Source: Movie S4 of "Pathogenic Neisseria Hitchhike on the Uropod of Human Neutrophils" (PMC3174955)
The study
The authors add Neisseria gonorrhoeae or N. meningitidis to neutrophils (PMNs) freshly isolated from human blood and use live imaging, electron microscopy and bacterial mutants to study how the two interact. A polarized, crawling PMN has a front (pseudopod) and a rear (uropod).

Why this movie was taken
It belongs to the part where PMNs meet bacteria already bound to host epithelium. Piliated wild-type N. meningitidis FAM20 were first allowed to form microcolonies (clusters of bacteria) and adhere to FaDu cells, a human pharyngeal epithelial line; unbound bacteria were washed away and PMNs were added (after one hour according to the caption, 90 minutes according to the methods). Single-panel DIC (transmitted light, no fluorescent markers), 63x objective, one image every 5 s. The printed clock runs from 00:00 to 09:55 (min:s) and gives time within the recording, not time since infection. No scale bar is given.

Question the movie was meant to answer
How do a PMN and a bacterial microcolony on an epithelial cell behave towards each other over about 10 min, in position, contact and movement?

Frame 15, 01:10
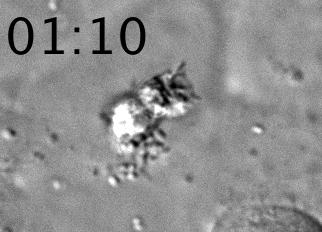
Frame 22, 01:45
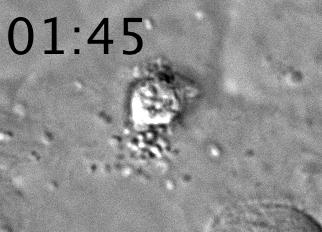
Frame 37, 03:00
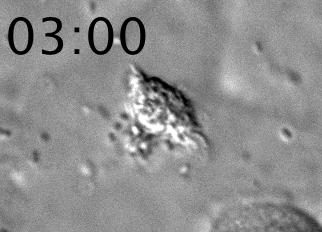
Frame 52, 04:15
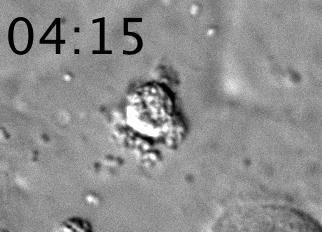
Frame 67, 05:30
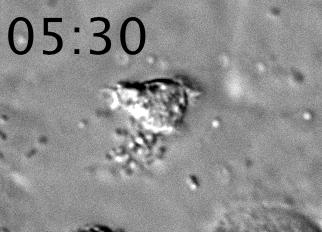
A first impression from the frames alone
Failed departures recur at a roughly regular interval of about 1 min, as in a tethered oscillator. Seen: the cell is strongly extended near 01:10, 02:15, 03:20, 04:30, 05:40, 06:35-07:00, 07:55-08:30 and 09:20. Rounding or collapse back against the bacteria lies between most of these, leaving successive extensions roughly 60-85 s apart. The notes report repeated polarity loss but not this spacing. Inference: front growth may load the bacterial link, raise membrane or cortical tension, and end in front collapse and myosin recoil, giving a relaxation oscillator whose period is set by the tether. Alternatively, the intrinsic actin/myosin rhythm of the PMN may simply become visible because the cell cannot leave. The peaks were picked by eye, so the regularity is provisional.

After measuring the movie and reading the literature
Trapped neutrophil stretches repeatedly, without a proven rhythm
A white blood cell held by a clump of bacteria stretches and rounds up again many times in ten minutes, but the stretches point in different directions, do not all move away from the bacteria, and are not shown to be more regular than chance.

Tests that would decide the claim are missing: there is one tethered cell, and no movie in which only the tether is removed. What can be measured mostly goes against the oscillator, with some results for a weak rhythm in shape.

A neutrophil sits against a small meningococcal colony on a pharyngeal cell for ten minutes. The first reader saw eight failed departures about a minute apart. The stretching is real: the cell alternates between compact and long forms while touching the bacteria. The list is selective, though. A spindle at 2:35-3:00 is missing, and 6:20-7:20 is one persistent two-lobed state. The long axis at the eight events ranges from horizontal to vertical, and the cell reaches unusually far from the colony in only four of eight. At 6:50 it is among its most elongated while almost at its closest to the colony.

For a rhythm: aspect ratio and major axis have their best period at 69-71 s. At one threshold the aspect-ratio intervals are more even than correlated noise (p=0.02), and major axis gives p=0.01-0.10. Power in the 55-90 s band is raised for elongation (p=0.00-0.10), but the band came from the claim itself. Against it: searched over periods, only 2 of 6 aspect-ratio spectra reach 0.05; other thresholds and another mask give p=0.23-0.47; length read by eye peaks at 43 s and not significantly. Distance from the colony reaches significance in none of ten period searches. An implanted rhythm carrying half the variance was found in 48 of 60 trials, one carrying 30% in 26, so a weak rhythm is not excluded.

The other movies do not settle it. One PMN in S1 shows a single slow change in 200 s. One S5 PMN without a colony shows two 80 s intervals: too few for a rhythm, but such spacing evidently does not need a tether.

The paper reports the trapping, calls it transient, draws it in Fig 9B and marks changing fronts in Fig 8A; I found no timing there. Published work describes random pseudopod starts with mutual inhibition (PMC7725310) and tension limiting front growth (PMC4900667).

Seen: irregular, multidirectional stretching in one held cell. Inferred: ordinary front competition in a cell that cannot leave. Untested: tension, myosin and tether loading. A tether-timed oscillator is not supported.

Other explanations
1) Weak intrinsic PMN shape timescale of ~70-80 s, seen because the cell stays in view: about 23%. For: AR and major-axis peaks at 69-71 s; two 80 s intervals in one untethered S5 PMN. Against: metric- and threshold-dependent; one tethered cell. 2) Relaxation oscillator with period set by the bacterial tether: about 4%. For: sustained contact and repeated extension. Against: distance traces not significant in 0 of 10 period searches, 4 of 8 events not far from the colony, variable axis, similar spacing in one untethered cell. Tension, myosin and tether load are not visible in DIC. 3) Segmentation or focus artefact producing the whole signal: about 3%. Against: shape changes are plain in raw frames; individual peaks such as 3:20 are inflated.

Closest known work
Nearest opened: PMC3174955 (source): same cell, trapping and changing fronts; what is left is only the timing, which is not established. PMC7725310 (opened at passages): pseudopod START and STOP in several species including neutrophils; START of a first pseudopod is random and a second is inhibited by the first. Same: serial stochastic fronts. Differs: no bacterial hold; single pseudopods, not whole-cell elongation. PMC4900667 (abstract in a check, passages): protrusion raises membrane tension, which limits actin assembly. Same: the proposed feedback. Differs: no tethered-cell rhythm in what I read. Not opened, abstract openings only: PMC7380942 (Rac1/Rho oscillations drive front protrusion and retraction), PMC3808352 and PMC9630475 (uropod retraction defects).

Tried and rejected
Tests the claim needs that could not be run: many tethered cells, matched free PMNs on FaDu cells, non-piliated or pilT bacteria, ROCK or myosin inhibition, a tension probe; none is in these movies. Watershed separation of cell from colony failed and was replaced by fixed cuts in five settings, a sloped mask that only partly recovered the 2:35-3:00 spindle, and an eye-read two-tip length, which was not blind to the claim. Surrogates were AR(1) series matched in lag-1 correlation, not shuffles, since shuffling removes the slow correlation. S5 free-cell tracking worked for one cell of three.

